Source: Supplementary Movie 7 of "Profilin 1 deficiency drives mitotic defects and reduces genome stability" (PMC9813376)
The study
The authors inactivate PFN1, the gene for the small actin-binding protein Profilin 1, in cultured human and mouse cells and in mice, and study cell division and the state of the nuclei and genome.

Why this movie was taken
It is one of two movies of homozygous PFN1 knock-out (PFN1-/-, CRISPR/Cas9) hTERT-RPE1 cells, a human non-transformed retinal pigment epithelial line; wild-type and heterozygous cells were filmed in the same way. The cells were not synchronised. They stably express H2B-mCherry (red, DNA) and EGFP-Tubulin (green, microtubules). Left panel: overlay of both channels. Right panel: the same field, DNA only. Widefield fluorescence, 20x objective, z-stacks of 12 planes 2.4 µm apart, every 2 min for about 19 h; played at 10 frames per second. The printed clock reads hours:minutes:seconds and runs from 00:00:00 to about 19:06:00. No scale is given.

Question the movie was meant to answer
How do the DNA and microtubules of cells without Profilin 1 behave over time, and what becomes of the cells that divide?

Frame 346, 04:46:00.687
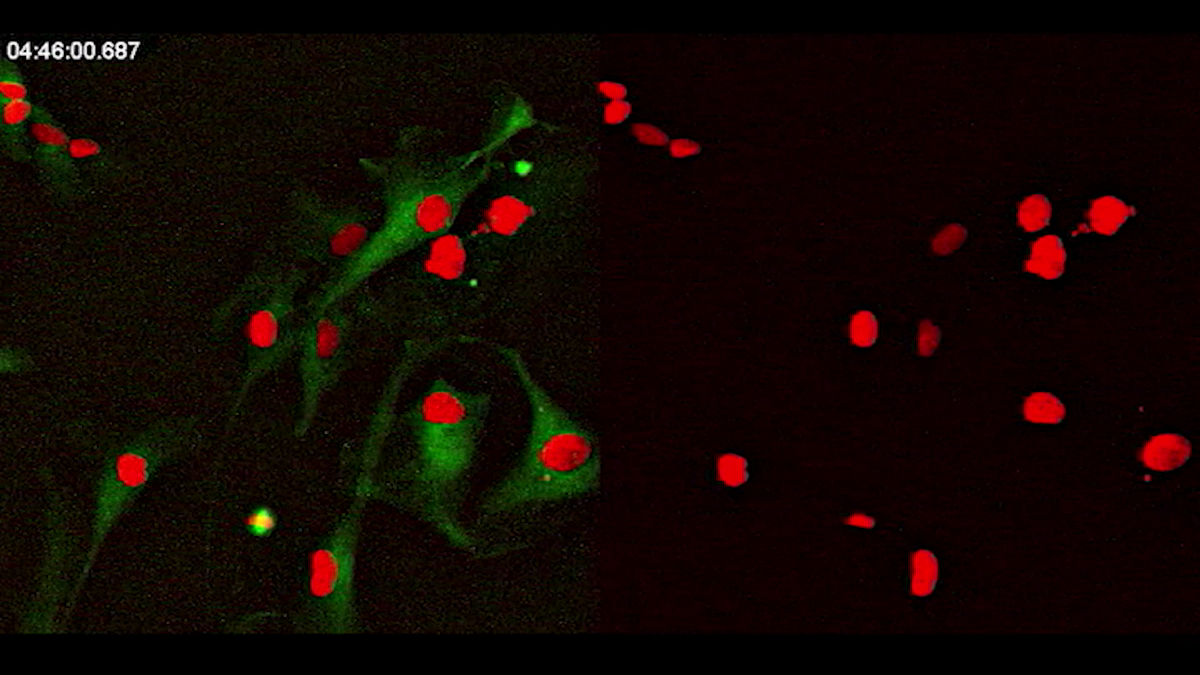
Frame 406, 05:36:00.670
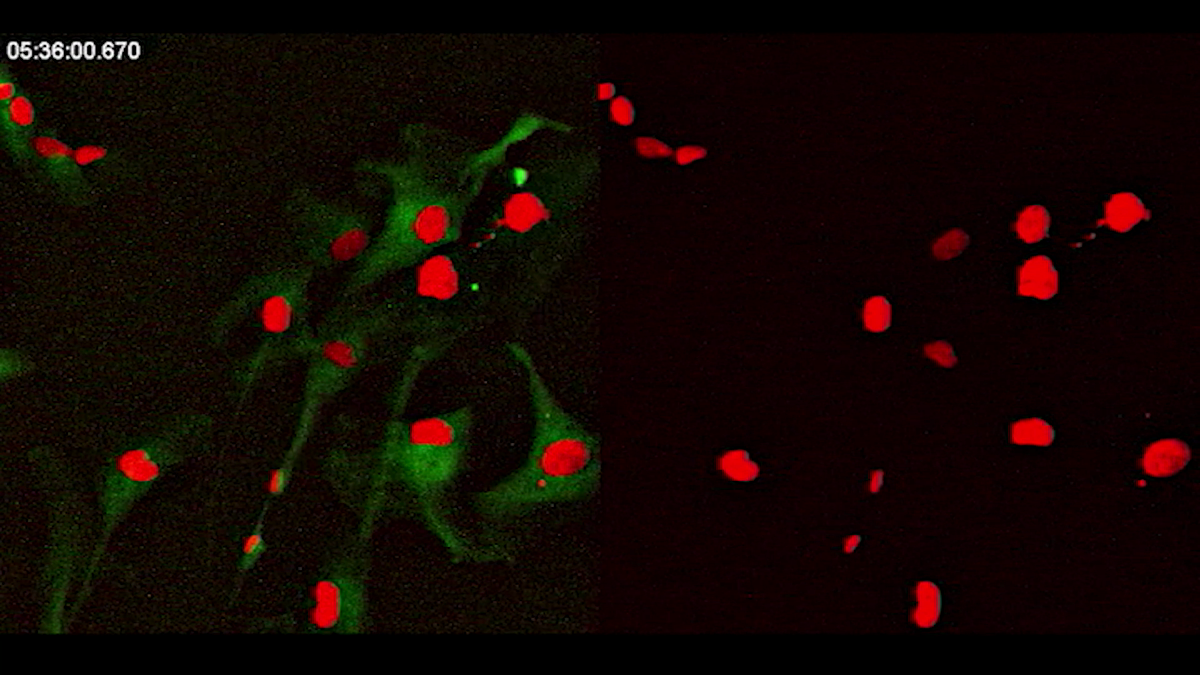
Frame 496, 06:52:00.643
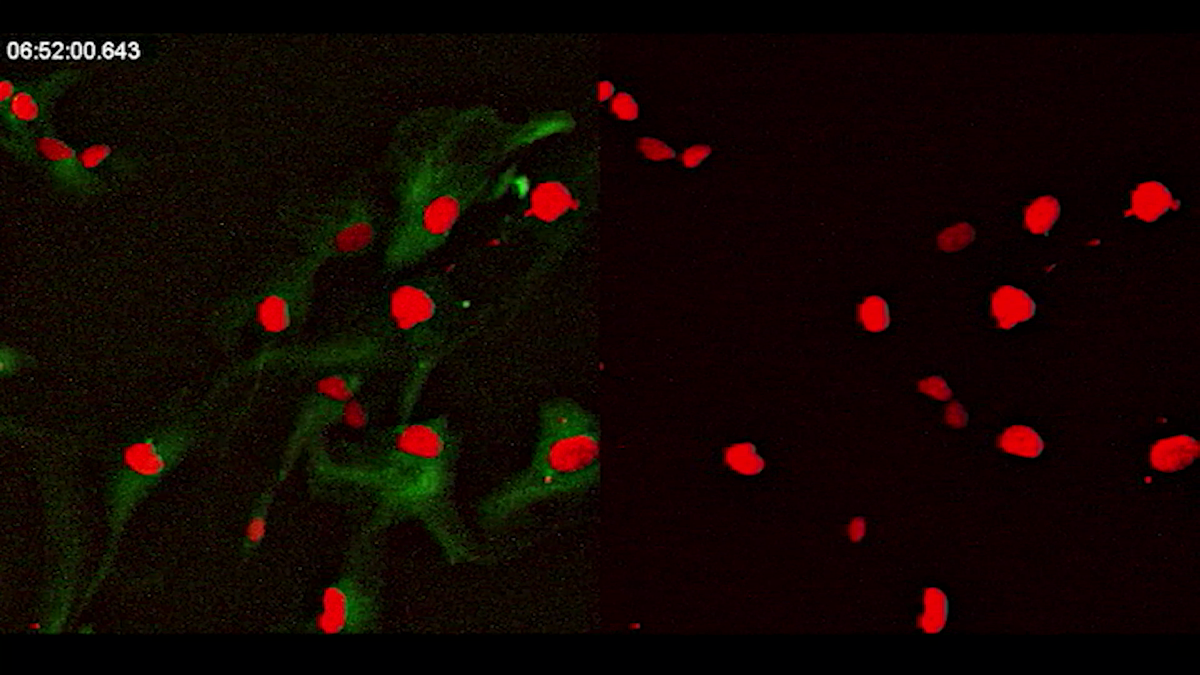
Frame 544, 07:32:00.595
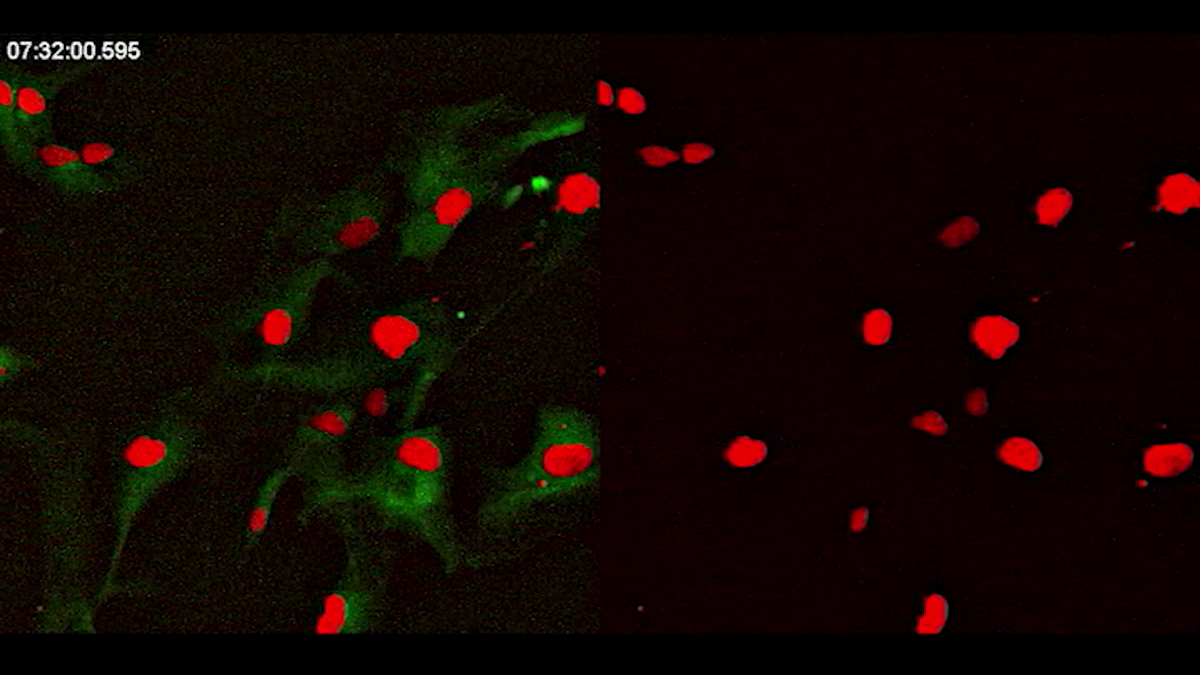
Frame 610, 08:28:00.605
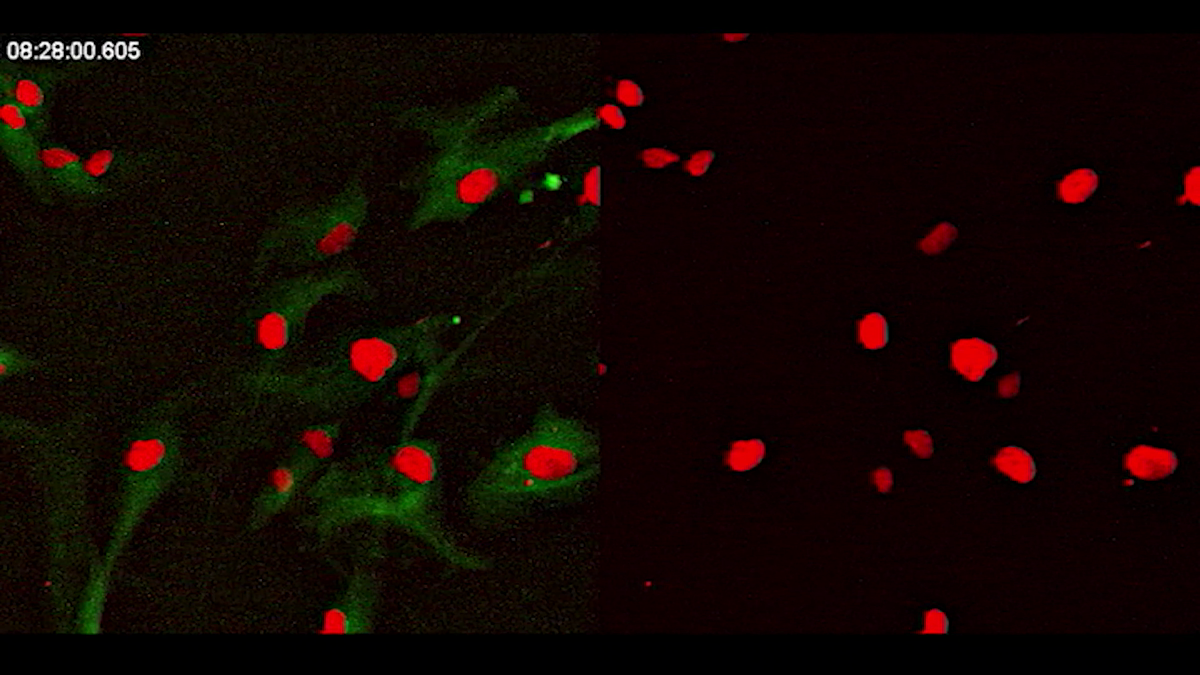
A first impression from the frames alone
Broken chromatin-bridge end is not reabsorbed: it compacts slowly and stays towed at a nearly fixed offset for hours. Seen: H2B beads lie between the sister nuclei, and the gap opens mainly in its middle. The lower bead draws out to a streak (frames 589-629), then shortens to a dot over roughly an hour or two. That dot follows the nucleus at a roughly constant distance, on the side the sister left from, until the end. Known: a tense thread that breaks would be expected to recoil quickly toward its nucleus. Inference: the slow shortening and persistent offset suggest a viscous or confined stub, or a stub still tied to the nucleus by DNA too poor in H2B to see. A free micronucleus would be expected to wander more around the nucleus.

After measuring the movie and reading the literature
DNA speck from broken bridge follows its nucleus
In one cell, a bead of DNA left from a bridge between two sister cells was never reabsorbed: it drew towards its nucleus slowly over about three hours and then kept a nearly steady place beside it for hours as the cell moved, but the movie cannot show whether an invisible thread holds it there.

What was claimed. The lower end of a broken chromatin bridge in a PFN1-/- cell is not reabsorbed, shortens slowly to a dot and follows its nucleus at a nearly fixed offset, which the reader took to suggest a viscous or confined stub or an unseen tether.

Limits first. This is one bridge end in one cell. No marker shows an envelope, membrane or naked DNA, so a tether cannot be tested, and the comparison with other specks came out mixed.

What is seen. Two daughters separate with a row of H2B beads between them. As the nuclei move from 102 to 272 px apart, the lower bead stays 48-61 px from the lower nucleus while the gap between beads grows from 16 to 134 px. The bead then travels with the nucleus to the end; both cover about 330 px, yet over 75 min the offset changes by only 7.8 px. Distance still varies from 61 to about 43 px and bearing drifts 20 degrees. Signal is retained. Between about 8:25 and 11:20 the bead draws in from 62 to 45 px and shortens, around the authors' stated breakage. Its length also rose and fell before and rose later, so compaction is not one clean event.

Why it stays. The bearing lies within 20 degrees of the cell's rear in 31 of 37 time blocks, but fails in 3 of 6 at frames 650-800 and 3 of 4 after 1200. Bead and nucleus do not turn rigidly together. These favour placement by the polarised cell. Against this, over equal durations only 1 of 4 comparison specks was as steady as the bead; two were somewhat looser and one wandered, though their nuclei moved less. That leans towards the reader's idea. The bead lies near the tubulin edge, but the edge test is not specific. I put untethered placement at 0.45 and a hidden thread at 0.40: effectively undecided.

A thread? A faint ridge joins nucleus and bead before frame 600, exceeding all 20 other bearings in 2 of 3 windows; it is absent in 4 of 4 later windows. Visible chromatin in the gap was thus lost around 8:20, by breakage or stretching. Histone reporters are compromised on stretched bridges, so absence does not prove release.

Literature. The movie legend gives the bridge, its breakage and micronucleated daughters but no tracking was found. Non-uniform stretching, retraction and persistent stubs are in PMC7347108; persistent bridge-derived micronuclei are in PMC2851613. What remains new is the long track of one bead. Nothing ties it to Profilin 1.

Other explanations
(a) Stub still joined to the nucleus by DNA too poor in H2B to see (the reader's idea): 0.40. For: the bead is steadier than 3 of 4 comparison specks; a faint ridge until frame 600 in 2 of 3 windows; it stays on the former bridge side; histone reporters are compromised on stretched bridges (PMC7347108). Against: no ridge in 4 of 4 later windows, no rigid co-rotation, one free micronucleus as steady. A histone-free thread would leave no ridge, so this is not excluded.
(b) Slow viscous or confined recoil as the cause of the approach at frames 605-815; compatible with either reading. About 0.4. For: length and distance fall together once. Against: both also rise and fall at other times, as cell-shape change would give.
(c) Bead outside the cell on a trailing fibre: 0.12. For: at or slightly beyond the tubulin edge at frame 1330. Against: no lag behind the nucleus.
(d) Debris without DNA or a substrate-fixed spot: 0.03. It arose from the bead row and moved about 330 px; a fixed speck in movie 5 has a field SD of 0.3 px.

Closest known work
Nearest: PMC7347108 (Umbreit 2020; passages read). Same: interphase bridges stretch non-uniformly, slack parts retract, the taut part breaks, stubs persist to the next mitosis; histone reporters are compromised on stretched bridges; micronuclei are not an immediate consequence of breakage in that interphase. Differs: GFP-BAF; no PFN1 loss; no long tracking of an isolated bead's offset in the passages read. Left as new: the hour-by-hour offset and length of one H2B bead over about 14 h.
PMC2851613 (passages read): in HeLa H2B-GFP, micronuclei from bridges are stably maintained for up to one cell cycle. Same: persistence. Differs: HeLa, hydroxyurea, no offset in the passages read.
PMC8505897 (passages read): bridge breakage in mitosis with chromatin-end retraction; other stage.
PMC7502055 (abstract only): most micronuclei persist. PMC3206950 (abstract only): micronuclei joined to the nucleus by a thin chromatin stalk, a precedent for rival (a).

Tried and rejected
Substrate-fixed debris: rejected by tracking. Tubulin focus at the bead: largely colour bleed. Visible thread to the end: none after frame 600; the early ridge is the positive case. Towing lag: none. Rigid rotation: not seen. One-way compaction: not supported. My own first claim that other specks are generally as steady: withdrawn, 1 of 4 is. Comparison tracks dropped on inspection: 868-1156 (same micronucleus, nucleus cut by the edge in 70 of 91 frames) and the WT candidate (a dim nucleus). The bright green speck near the bridge: not analysed, script stopped.

